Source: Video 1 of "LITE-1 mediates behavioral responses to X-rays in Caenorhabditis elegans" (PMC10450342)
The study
The authors expose freely behaving C. elegans (wild type, photoreceptor mutants and transgenic worms) to X-rays, film them, and test whether X-rays affect behaviour and whether UV-photoreceptor proteins are involved.

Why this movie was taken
It is the example of a wild type (N2) adult hermaphrodite crawling on an agar plate with a bacterial lawn, filmed before, during and after a 1 Gy/s focused X-ray pulse. Single panel, white LED back lighting, no fluorescent marker; worms appear dark on yellow. Other worms share the plate, but one is targeted. A red circle marks the beam location (spot about 0.85 mm across at the agar); it is not visible in the first and last frames. The stage could be moved to recentre the target worm, and recordings were stabilised for analysis. The trial protocol was 30 s baseline, 10 s pulse, 10 s after; whether the clip covers all of it is not stated. No clock or scale bar is visible.

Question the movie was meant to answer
Does the targeted worm's movement change when the X-ray beam is on, and if so, how and when?

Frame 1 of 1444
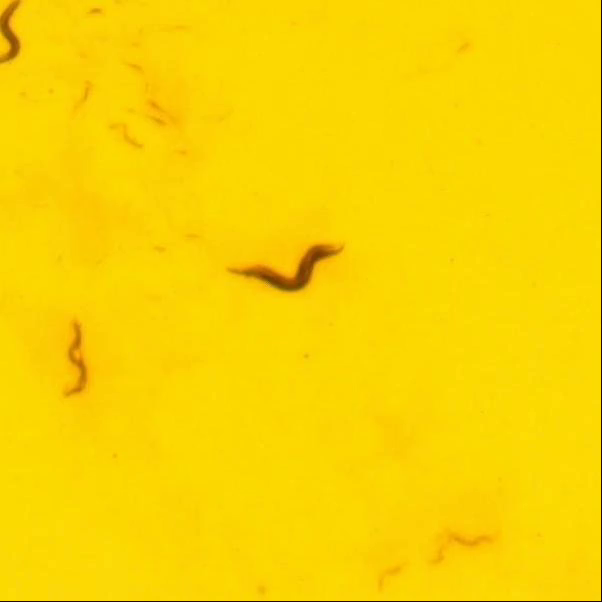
The targeted animal is an adult hermaphrodite at rest or crawling on food, and its motor system is what the experiment reads out. In C. elegans, cholinergic motor neurons contract body-wall muscle on one side while GABAergic neurons relax the other. Stretch feedback passes each bend along the body, so the worm pushes against the agar and slides along a sinusoidal track. Interneurons set direction: AVB and PVC promote forward crawling, AVA, AVD and AVE reversal. Food normally slows crawling, partly through dopamine.

The worm has no eyes, but LITE-1 lets it escape UV and blue light, acting mainly in the interneuron AVG with smaller roles for sensory neurons, while GUR-3 works in pharyngeal neurons (PMC12135013). Both are also linked to sensing hydrogen peroxide (PMC9521893). The pulse asks whether X-rays, directly or through reactive oxygen made in water, can also recruit such an escape circuit.

For now the adult holds one deep mid-body bend with shallower opposite bends toward both tapered ends, the posture of an active, coordinated motor system rather than paralysis. Its dense midsection is probably the granule-filled intestine and eggs. One frame cannot give speed or direction, and head and tail are not yet certain. The beam marker is absent, so this is presumably baseline; smaller worms nearby, probably larvae, offer untargeted comparison.

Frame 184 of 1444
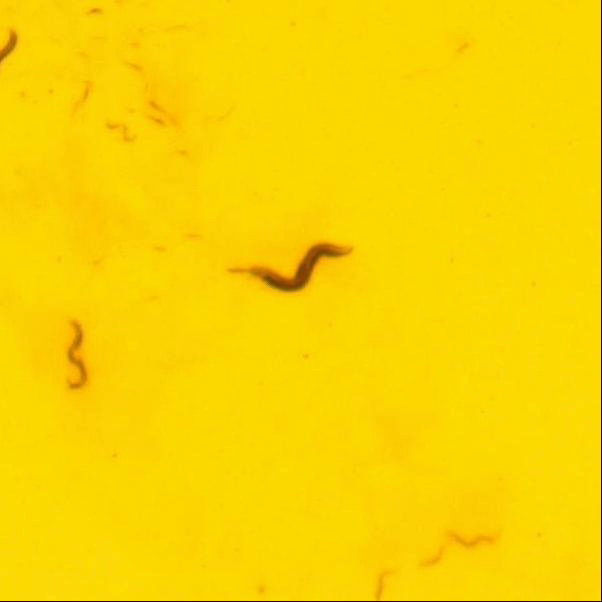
The adult is dwelling rather than travelling, so its pre-beam baseline is already slow. Its mid-body bend stays in place while the body makes one small back-and-forth slide through it: about 0.08 body lengths one way, then about 0.15 the other, ending slightly beyond its starting point. The leading end swings up and straightens, then curls over and reaches out. This mobile, pale-cored end is probably the head. Head and neck muscles can be driven separately from the rest of the body wall, which lets a feeding worm probe the lawn without sending a full wave backward. In other work, serotonin from NSM favours this state on food, while PDF signalling favours roaming.

The thin, whip-like line at the other end keeps its place on the agar while the body slides over it and off it again, so it is probably not the tail but a separate object, such as a small larva or a track mark. That makes the apparent shortening and lengthening a slide along the track rather than a defecation contraction. Untargeted neighbours change posture too, and no beam marker is visible, so nothing here points to X-rays.

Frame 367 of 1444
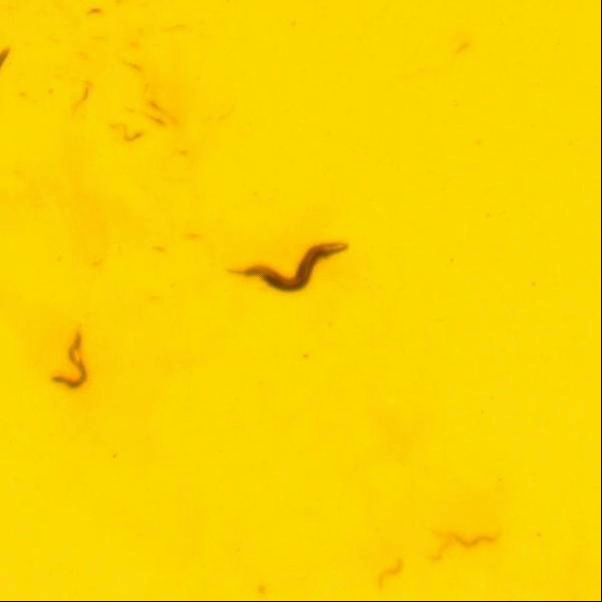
The adult is still dwelling, and what it does here is a short reversal followed by a forward slide along its own track. It first barely moves, then its thick body shifts tailward by about 0.16 body lengths while the mid-body bend stays put on the agar. The head draws back, swings and straightens, then curls over and extends almost to its starting reach. A brief switch from AVB to AVA dominance and back would produce this, with the head exploring on top of it.

The thin line beyond the tail vanishes as the body slides back over it and returns, in the same place, as the body goes forward, which again fits a separate object lying on the agar rather than a tail tip. The whole body is sliding, so defecation (about every 50–60 s in other work, PMC4657007) is not needed to explain the apparent shortening. The pale-cored mobile end fits a pharynx without intestinal granules, supporting its identity as the head.

A neighbour creeps along its own track, and no beam marker is visible, so brief spontaneous reversals belong to the baseline against which any X-ray response must stand out.

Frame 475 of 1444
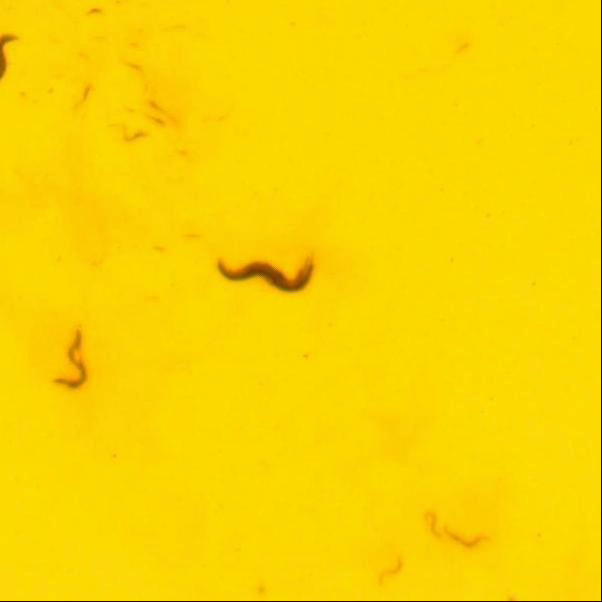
The adult makes a longer backward slide and, unlike in the earlier episodes, has not gone forward again by the end of this interval. It first holds still, then its head end withdraws quickly along its own track before slowing. The mid-body bend stays fixed on the agar while thick body passes tailward through it, shifting by roughly a quarter of the body length. The tail end advances over the thin object behind it and curls into a new bend, so this is true reversal rather than simple shortening. AVA-driven A-type motor neurons probably generate the tail-to-head wave, and the agar groove guides the body.

The head-tail call remains provisional and rests on the pale, slender, mobile end, which fits a pharynx. If the ends are swapped, this is a forward slide. No beam marker is visible, and another large worm also advances at the edge of the view, so spontaneous movement is the simplest reading.

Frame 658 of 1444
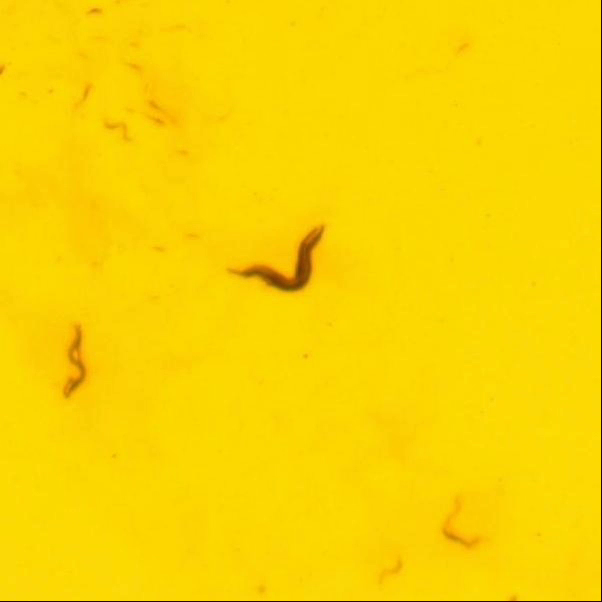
The adult ends its backward slide and goes forward again, so the reversal was an interruption of dwelling rather than a sustained escape. After a brief hesitation with the head curled, the head lifts, extends steadily and turns outward near the end. The deep bend stays fixed on the agar while the thick body feeds headward through it by about a quarter of its length and the trailing bend straightens. Probably AVA activity has fallen and AVB is again driving the B-type motor neurons, which send bending waves from head to tail, while head motor neurons steer the tip independently. At about 0.05 body lengths per second, this advance is more gradual than the withdrawal before it, fitting slow movement on food.

The thin object behind the tail is uncovered again in its old place as the body leaves it. The leading end again shows a pale core, which strengthens the head-tail call and the reading of the last slide as a reversal. With no beam marker visible and neighbours also shifting, including the large edge worm leaving view, this still looks like spontaneous baseline behaviour.

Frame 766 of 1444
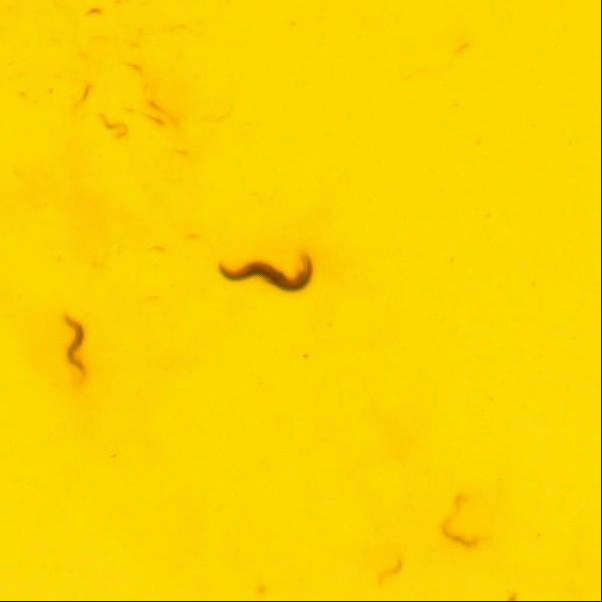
The adult reverses again, and the similarity to its earlier longer slide suggests its motor circuit is still switching spontaneously between forward and backward crawling. The head first turns slightly while the body holds still. The pale-cored head end then draws back toward the deep bend at a fairly even pace, the body shifting by roughly a fifth of its length. That bend stays fixed on the agar as thicker body passes tailward, and the tail end pushes over the thin object behind it into a fresh upward curl. As before, AVA-driven A-type motor neurons probably produce this. The trailing head curls and briefly shows a dark tip, perhaps from lifting or tilting.

The nearest large neighbour starts moving along its own track slightly later, which could be coincidence or a shared disturbance such as vibration. No beam marker is visible, so this reversal cannot be credited to X-rays; the baseline already includes unprompted withdrawals.

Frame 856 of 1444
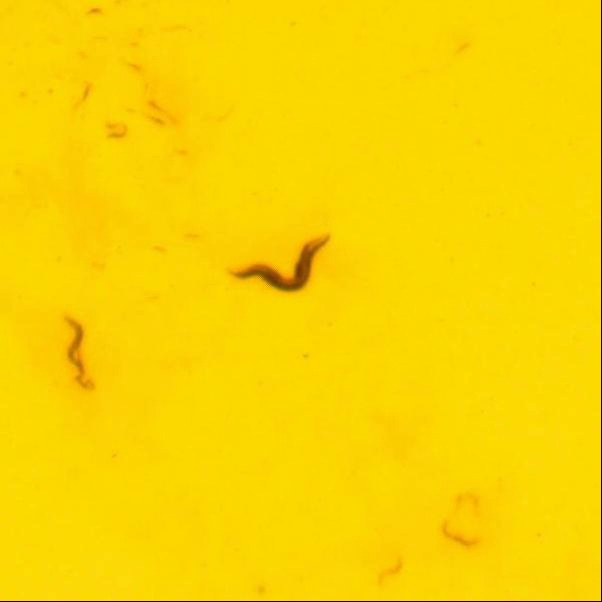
The adult switches back to forward crawling, repeating its earlier cycle of withdrawal, pause and advance. It stays almost still for about a second with its head end curled up. The head then straightens, pushes out past the deep bend and turns outward, while the trailing end is drawn in off the thin object behind it and its upward curl flattens. The deep bend keeps its place on the agar as the body feeds through it, so this is propulsion along the track and not just head searching. The advance covers almost a fifth of a body length in about two seconds, at least as fast as the withdrawal before it and the fastest long advance so far. Probably AVB-driven B-type motor neurons have regained control. The extending end shows two dark edges around a pale core, as expected for a pharynx, so the head call is firmer.

The nearest large neighbour also reaches out and curls one thin end, and a larva folds into a hairpin, both untargeted. No beam marker is visible. If the clip spans the full 50 s protocol, the baseline is almost over, and it already includes repeated reversals and recoveries that any X-ray response would have to exceed.

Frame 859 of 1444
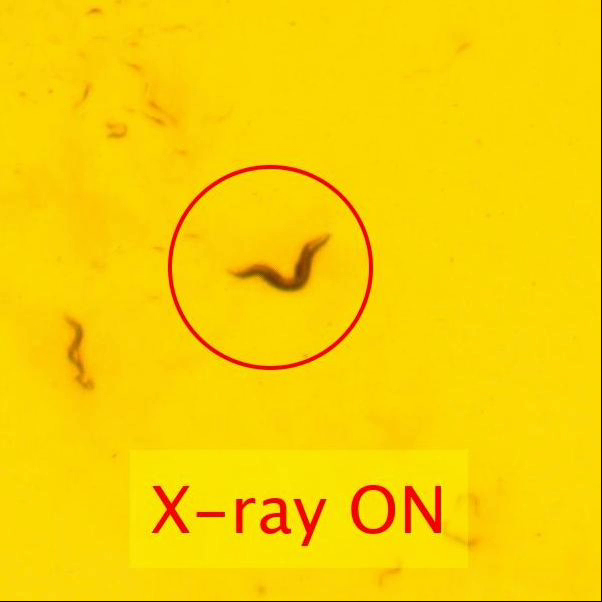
The X-ray pulse has just begun, and the adult has not yet responded. It keeps the same deep bend, extended pale-cored head and tail position, and its nearest large neighbour also holds its posture. The onset falls about 59% of the way through the clip, close to the 30 s mark of a 50 s trial, so the interval is probably only about a tenth of a second. That is too short to rule out a response: radiolysis of water is almost immediate, but oxidants must reach a sensor and its signal must pass through interneurons to muscle.

The beam starts during the forward phase of dwelling, with the head out, so an AVA-driven withdrawal should be easy to see. However, the worm has made such withdrawals unprompted, so timing, persistence and distance will matter. The circle encloses the whole body and is about 1.5 body lengths wide. If this is a roughly 1 mm adult, the circle is wider than the 0.85 mm spot, so the dose at each end is uncertain.

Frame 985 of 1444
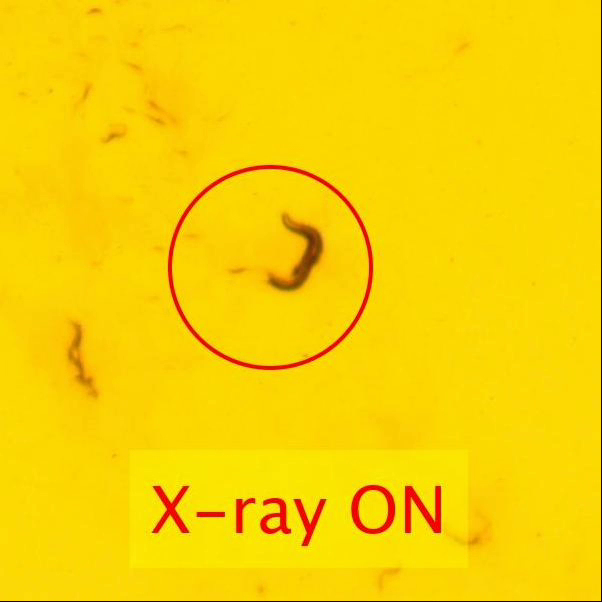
The adult begins a sustained slide toward its pale-cored end while the beam is on, going beyond the stretch of track it shuttled along at baseline. If the trial timing holds, it mostly swings that tip for the first second and a half. It then draws back by about a tenth of a body length at around two seconds, no more than its baseline slips. From about 2.4 s it pushes out, passing its furthest baseline point at about 3.3 s, with its leading end curling over as its trailing end runs toward the deep bend. Probably AVB-driven B-type neurons dominate. An X-ray-evoked roam is plausible, since blue light over the whole plate speeds wild-type crawling about fourfold but lite-1 mutants only slightly (PMC12135013). A spontaneous exit from dwelling is not excluded.

The thin object behind the tail stays on the agar as the body leaves it completely, confirming that it is separate, perhaps a larva. The head call rests mainly on the pale core and mobility of the leading end; if it is wrong, this is a reversal. Untargeted worms also move: the nearest neighbour shifts slightly and the hairpin larva opens.

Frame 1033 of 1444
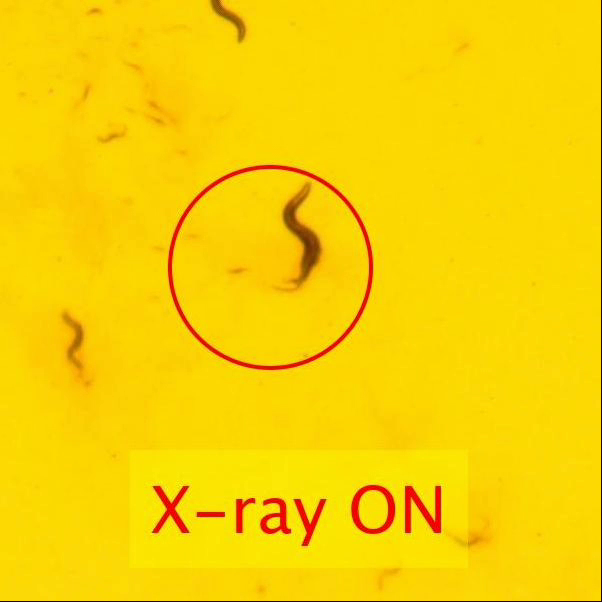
The adult resumes forward crawling after a brief stall and by about six seconds into the pulse, if the trial timing holds, is travelling rather than shuttling. Its pale-cored head reaches outward while the tail nearly stops for about half a second. The head then bends to the opposite side and extends toward the beam edge, and the body starts moving again. The bend behind the head holds its place on the agar as thicker body feeds into it, while the trailing end is drawn out of the old curve. That is a head-to-tail wave with little slip, probably from AVB-driven B-type motor neurons and stretch feedback. The advance is about a fifth of a body length with no withdrawal, so the stall did not become another reversal as in the baseline.

A slender line appears beside the tail, but it stays in place as the body moves off, so the forked outline there is probably another larva or a track mark rather than the tail tip.

Sustained forward crawling fits an X-ray-evoked escape from dwelling. However, a large untargeted worm also crawls in from the edge of the view and the nearest neighbour moves, both outside the circle, so spontaneous travel or a shared disturbance remains possible.

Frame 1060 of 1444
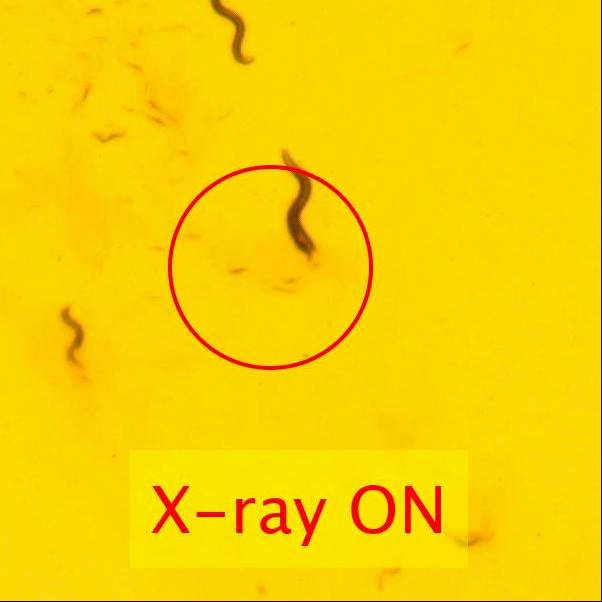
The adult keeps crawling forward about seven seconds into the pulse, if the trial timing holds, and is now carrying its head out of the marked beam. It swings its head from one side to the other and extends it, while the bend behind holds its place on the agar and the body feeds through. This half-cycle fits rhythmic head bending passed back by B-type motor neurons. The advance, roughly a quarter of a body length in about a second, is faster than in the previous interval, with no pause or withdrawal.

The trailing end pulls clear and leaves two small slender objects behind, probably larvae.

Leaving the beam fits escape, but does not prove the worm senses its edge: a straight run also carries it out. The large untargeted worm outside the circle also advances at a broadly similar pace and curls its leading end, so speed alone cannot implicate X-rays.

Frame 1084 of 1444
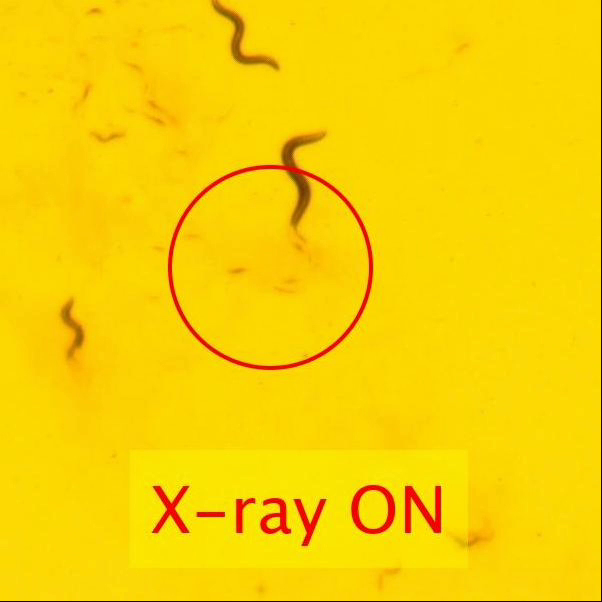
The adult keeps running forward about eight seconds into the pulse, if the trial timing holds, and the anterior third or more of its body is now outside the marked beam. Its head bends over, then extends toward the opposite side, while the preceding bends hold their places on the agar and the tail is drawn through them. The advance is steady, about a quarter of a body length in under a second, so AVB-driven B-type motor neurons probably still dominate.

The nerve ring and most head sensory neurons have therefore probably left the beam, yet the run shows no sign of slowing. Lingering oxidants, sensing in the still-exposed rear or a self-sustaining forward state could each explain that.

The pale patch near the tail stays on the agar as the body leaves, so it was probably an overlapped larva or track feature rather than anatomy.

Outside the circle, the large worm advances about as far, which still prevents crediting X-rays from this run alone.

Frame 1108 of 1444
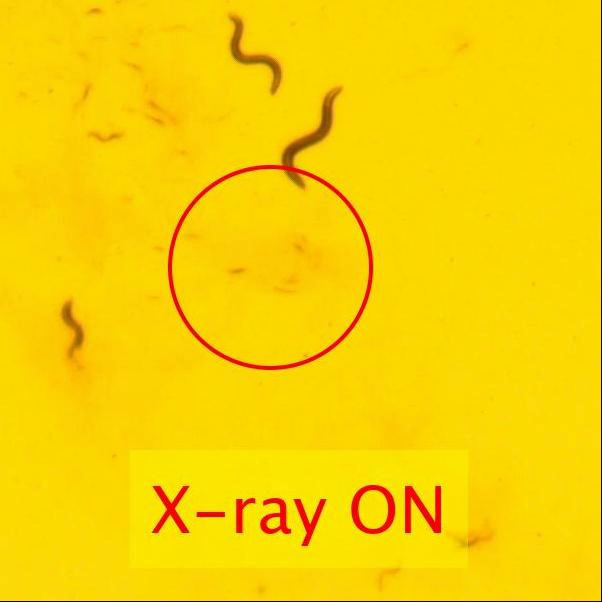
The adult is still running forward nearly nine seconds into the pulse, if the trial timing holds, and only about the last fifth of its body remains inside the marked beam. Its head swings from one side across to a straighter heading while the bend at the beam edge stays fixed on the agar and the body threads through it. It advances about a third of a body length in under a second without pausing, its fastest pace so far and about four times its fastest long advance at baseline. This steady wave probably still reflects AVB and B-type motor neuron activity, with head motor neurons setting each new bend. The leading tip now shows two dark edges around a pale core, which supports the pharynx call.

The smaller neighbour outside the circle barely moves, giving little support to a continuing plate-wide disturbance. The large worm beyond the beam still advances, however, so spontaneous running cannot be excluded.

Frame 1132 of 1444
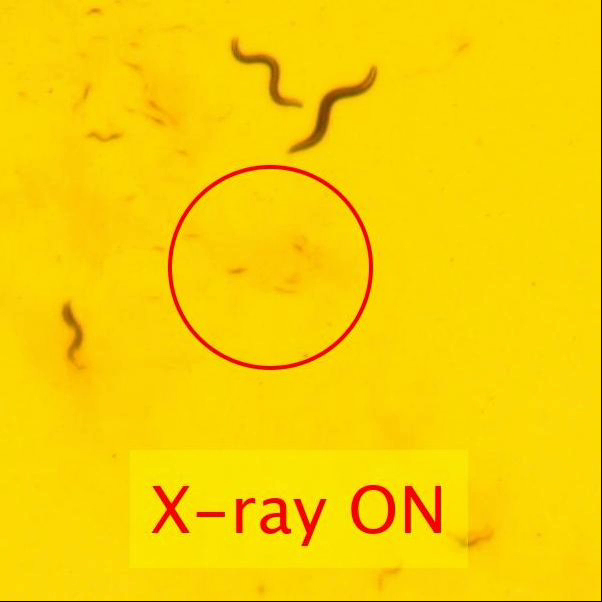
The adult finishes carrying its whole body out of the marked beam, a little over nine seconds into the pulse if the trial timing holds, so it has left before the X-rays switch off. Its tail is drawn through the bend at the beam edge and clears it about midway through the interval, while the head swings outward and then back to the other side. The bends hold their places on the agar and the body advances about 0.3 body lengths. AVB and B-type motor neurons probably still drive this forward state, which no longer depends on any body part lying inside the circle, though lingering oxidants could prolong it. The trailing end shows a tapered tip, which fits a tail.

The large untargeted worm also advances, slightly less far for its length, and bends its leading end toward the target's track, while the smaller neighbour barely moves. Escape is plausible, but spontaneous roaming remains open.

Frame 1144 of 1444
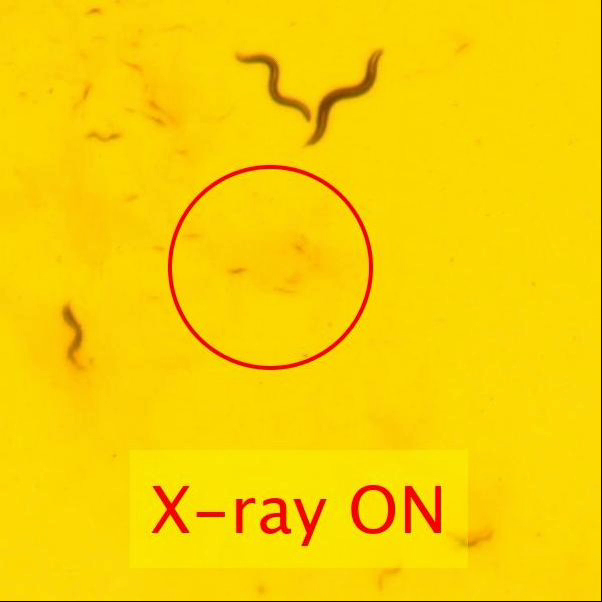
The adult keeps running forward outside the marked beam just before the pulse ends, about ten seconds in if the trial timing holds. Over roughly 0.4 s it advances about 0.15 body lengths, as fast as while leaving the beam, with no pause or reversal. Its bends stay in place on the agar while the head straightens outward and the tail is drawn into the last bend, so AVB and B-type motor neurons probably still hold the forward state. Leaving the circle has not stopped the run, but less than half a second is too short to show whether the drive decays.

The large untargeted worm advances about as far and curls its head alongside the target's rear flank without clear contact. Touch could soon stimulate either animal and confound later movement.

The small slender objects still inside the circle do not visibly move. If they are larvae, exposure is not making them run, but they may be tracks or debris.

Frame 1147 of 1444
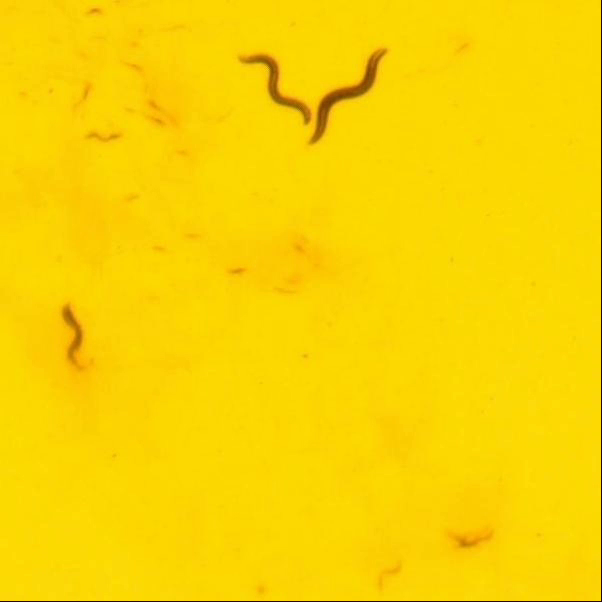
The X-ray pulse has just ended, and the adult carries on forward with no visible reaction. Over roughly a tenth of a second its head and tail both advance by a few hundredths of a body length, in keeping with its earlier pace, so AVB and B-type motor neurons probably still hold the forward state. This is too brief to reveal an off-response. The worm had already crawled out of the marked beam, so switch-off should barely change its own exposure; any later slowing would more likely reflect fading oxidants, a decaying internal state or new food and contacts.

The marker's appearance and disappearance divide the clip almost exactly as 30 s, 10 s and 10 s, which supports the earlier timings.

The large untargeted worm also keeps sliding forward, its curled head passing close to the target's tail without clear contact. The slender objects left in the former beam spot stay still.

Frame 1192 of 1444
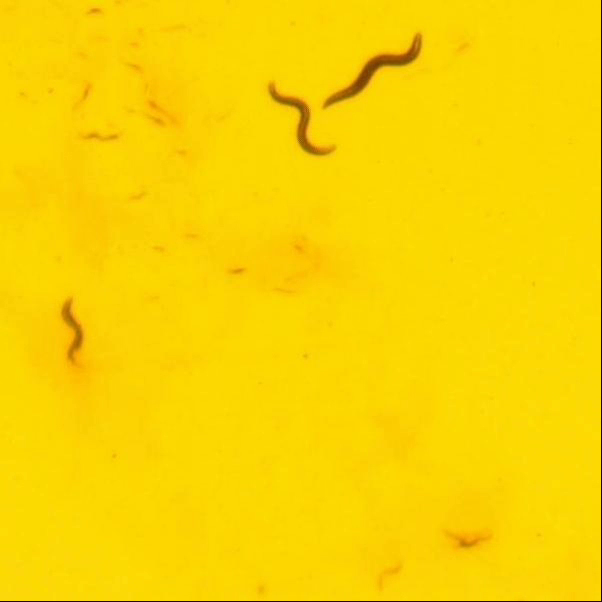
The adult keeps crawling forward for about 1.6 s after the pulse, so the run outlasts the X-rays, but it has lost speed. Its head bends to one side and then swings to the other, the earlier bends hold their places on the agar, and the tapered tail is drawn through them without a reversal. AVB and B-type motor neurons probably still sustain the forward wave. The advance is about a third of a body length at roughly 0.2 body lengths per second, little more than half its pace just before the beam went off.

The large untargeted worm does not slow in the same way: it covers almost half its length at close to its earlier pace, so uneven frame timing is unlikely to explain the change. The slowing is still not clearly an off-response, because the target had already left the marked beam before it.

This second worm slides past the target's tail with a narrow gap still visible, then curls its head behind it, and the two are now separating. No contact is visible. The adult has not returned to its baseline shuttling, which fits either a persistent evoked state or spontaneous roaming.

